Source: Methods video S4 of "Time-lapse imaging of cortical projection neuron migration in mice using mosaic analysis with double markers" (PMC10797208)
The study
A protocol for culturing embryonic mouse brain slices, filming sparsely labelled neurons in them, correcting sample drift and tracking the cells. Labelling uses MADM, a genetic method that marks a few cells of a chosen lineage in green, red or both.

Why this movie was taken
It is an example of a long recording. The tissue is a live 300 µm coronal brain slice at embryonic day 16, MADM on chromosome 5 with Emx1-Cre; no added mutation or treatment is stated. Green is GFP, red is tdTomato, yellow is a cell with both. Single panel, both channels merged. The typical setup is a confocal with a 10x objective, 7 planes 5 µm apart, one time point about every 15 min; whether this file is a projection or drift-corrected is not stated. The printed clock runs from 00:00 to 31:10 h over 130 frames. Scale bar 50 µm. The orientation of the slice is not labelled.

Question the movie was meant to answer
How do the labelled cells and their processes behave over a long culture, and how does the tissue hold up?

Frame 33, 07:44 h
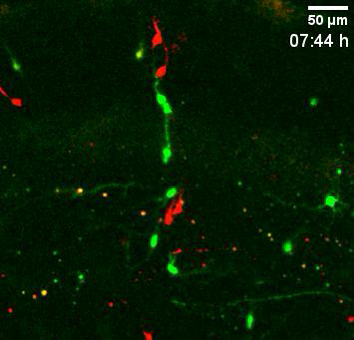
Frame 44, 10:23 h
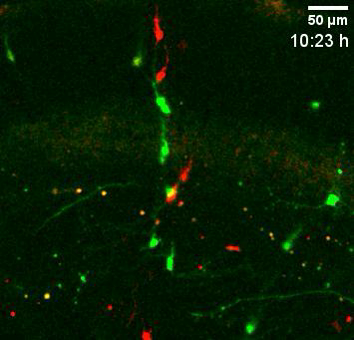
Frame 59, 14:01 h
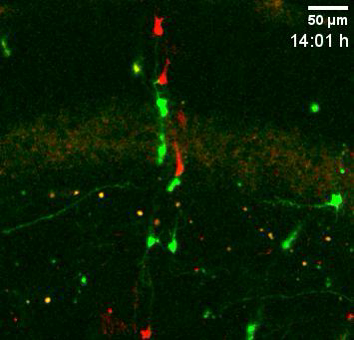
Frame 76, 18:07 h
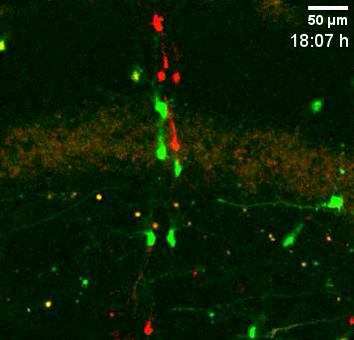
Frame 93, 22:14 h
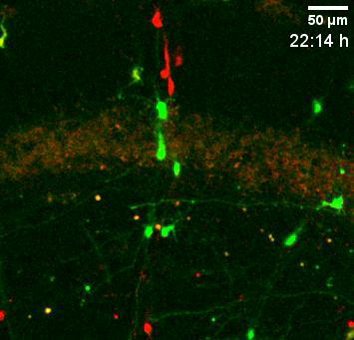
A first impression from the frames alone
A sharply bounded band gains signal in both channels from about 8 h. Frames: the band is barely visible before about 07:44 h, brightens strongly to about 18 h, then changes slowly, while tissue above and below stays dark. Migrating neurons cross it. The laminar restriction rules out a global gain change. Established knowledge: the subplate lies between cortical plate and intermediate zone and holds early-born neurons. Inference: this could be a layer-specific stress or autofluorescence response, late appearance of labelled neuropil, or uptake of labelled debris by one layer. A layer switching optical state over 10 h in a slice would be a useful, possibly undescribed, marker of culture age.

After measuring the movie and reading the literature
One brain-slice layer starts glowing during culture
In one cultured slice of embryonic mouse cortex, a roughly 50 µm band below the cortical plate, dark at first, slowly lights up in green and then red while the layers on either side stay dark; what makes it glow is not known.

The tests that would name the cause, a spectrum, an unlabelled slice, a z-stack and stains, are not available, and the colour test I could run did not separate the explanations.

What is seen is firm in one slice of one. A tangential layer, initially as dark as its neighbours, gains green signal from about 6 h and red from about 9.5 h, and by 20 h is an orange band roughly 50 µm thick spanning the field. The cortical plate above and axon-rich zone below change little, excluding a gain change. The mottled texture persists for hours, and the colour reddens. From its position beside the tangential axons it is probably subplate, but it was not stained.

It does not repeat in the same layer. Of two independent comparison recordings, S1/S2 stays flat there for 12 h, by when this band had clearly risen; S3 is too densely labelled to judge. The S1 marginal zone does redden, and a patch at the top edge here brightens earlier, but calling this a shared subplate and marginal-zone response would go beyond the data.

I lean to stress-related autofluorescence, about 45%. Labelled cells are sparse, the signal fills the layer, and no filaments are resolved in it. I first took its uniform orange hue as evidence against labelled neurites. A control removed that: the labelled axon bundle in S1 is just as uniform. A dense plexus of labelled neurites therefore stays at about 25%.

Refocusing also stays open, at about 15%. Two somata below the band kept sharp edges and 10 of 14 nearby spots kept their contrast within twofold, but 2 gained, 2 fell, and a cortical-plate soma sharpened strongly just as the band appeared.

The layer is not simply dead: the one neuron tracked across it moved at about 8 µm/h. Late orange bodies accumulate at its lower edge; a few are branched like phagocytes, but only 1 of 41 tracks moved more than 12 µm.

The source paper warns that tissue becomes less viable after 12 h, but in the text read and both figures it shows no such band. The nearest paper opened is a review reporting disputed vulnerability of subplate neurons to oxygen and glucose loss. What remains new is the live brightening of one layer, cause unknown. An unlabelled littermate slice filmed for 24 h with a spectral z-stack would decide between the explanations.

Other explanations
1. Genuine GFP/tdTomato in a dense plexus of fine neurites, about 25%. For: same hue as the labelled S1 bundle; the source says axons are growing in S4; subplate and marginal zone are neuropil layers (established knowledge); dark holes could be unlabelled somata. Against: sparse labelling, few yellow cells, no filament resolved in the band although thin axons are resolved just below.
2. Tissue moving into focus, about 15%. For: a green cortical-plate soma near the band sharpened and brightened in the onset window (peak 83 to 239, steepest edge 18 to 59, frames 3-51); 2 of 14 spots near the lower edge gained more than twofold, one from 14 to 225. Against: 2 other somata below the band kept similar edges (60-77 and 46-62; one was clipped by the search window); 10 of 14 spots stayed within twofold first to last, 2 fell; neighbouring layers stayed dark.
3. Uptake or binding of labelled debris or protein by the layer, about 10%. For: beaded debris lies next to it; subplate and marginal zone share matrix molecules; some late bodies look phagocyte-like. Against: the debris-bearing tissue itself barely brightens.
4. Gain, display or splice artefact, under 2%: adjacent layers nearly flat.
5. Microglia as the whole source, about 1%: the band precedes the bodies by hours. A late contribution is possible, untested.

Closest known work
Nearest opened: PMC6246655, a review: subplate neurons reported more susceptible to hypoxia-ischaemia and oxygen-glucose deprivation, but disputed. Same layer and a plausible cause. Left as new: a live, unprompted two-channel brightening of that presumed layer in culture, in one slice.
PMC10939316 (keyword passages): same lab, E16 MADM-11 slices filmed about 12 h; no autofluorescence hit.
PMC10957175 (keyword passages): neurocan, hyaluronan and tenascin-C accumulate in subplate/intermediate zone, neurocan also in marginal zone and less in cortical plate; similar laminar pattern by antibody, not arising in culture.
PMC4374456 (keyword passages): postnatal subplate ER stress; no autofluorescence hit.
PMC8973892 (keyword passages): microglial granules autofluoresce broadly under 488 nm; relevant to the late bodies, not embryonic or laminar.
PMC10067636 and PMC3398896: abstracts only: induced autofluorescence in adult brain; microglia gathering in an injured slice layer over days.

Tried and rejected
Single-hue argument for autofluorescence: withdrawn; labelled S1 axon bundle gives the same hue statistics. My earlier claim that refocusing is unlikely: weakened; one cortical-plate soma sharpens during onset and 2 of 14 spots gain contrast. Two traces discarded because the tracker jumped to other objects: the right cortical-plate cell in a check (redone) and 'yellow CP'; the 'green cell in band' trace is saturated and starts after onset. Global gain change: rejected. Travelling wave: no consistent gradient. Same-layer repeat in S1: absent; its axon bundle loses signal. Motile phagocytes: only 1 of 41 tracks moved more than 12 µm. Red-green texture correlation not used, since cortical plate also gives 0.44-0.75. 10 literature searches found no such band.

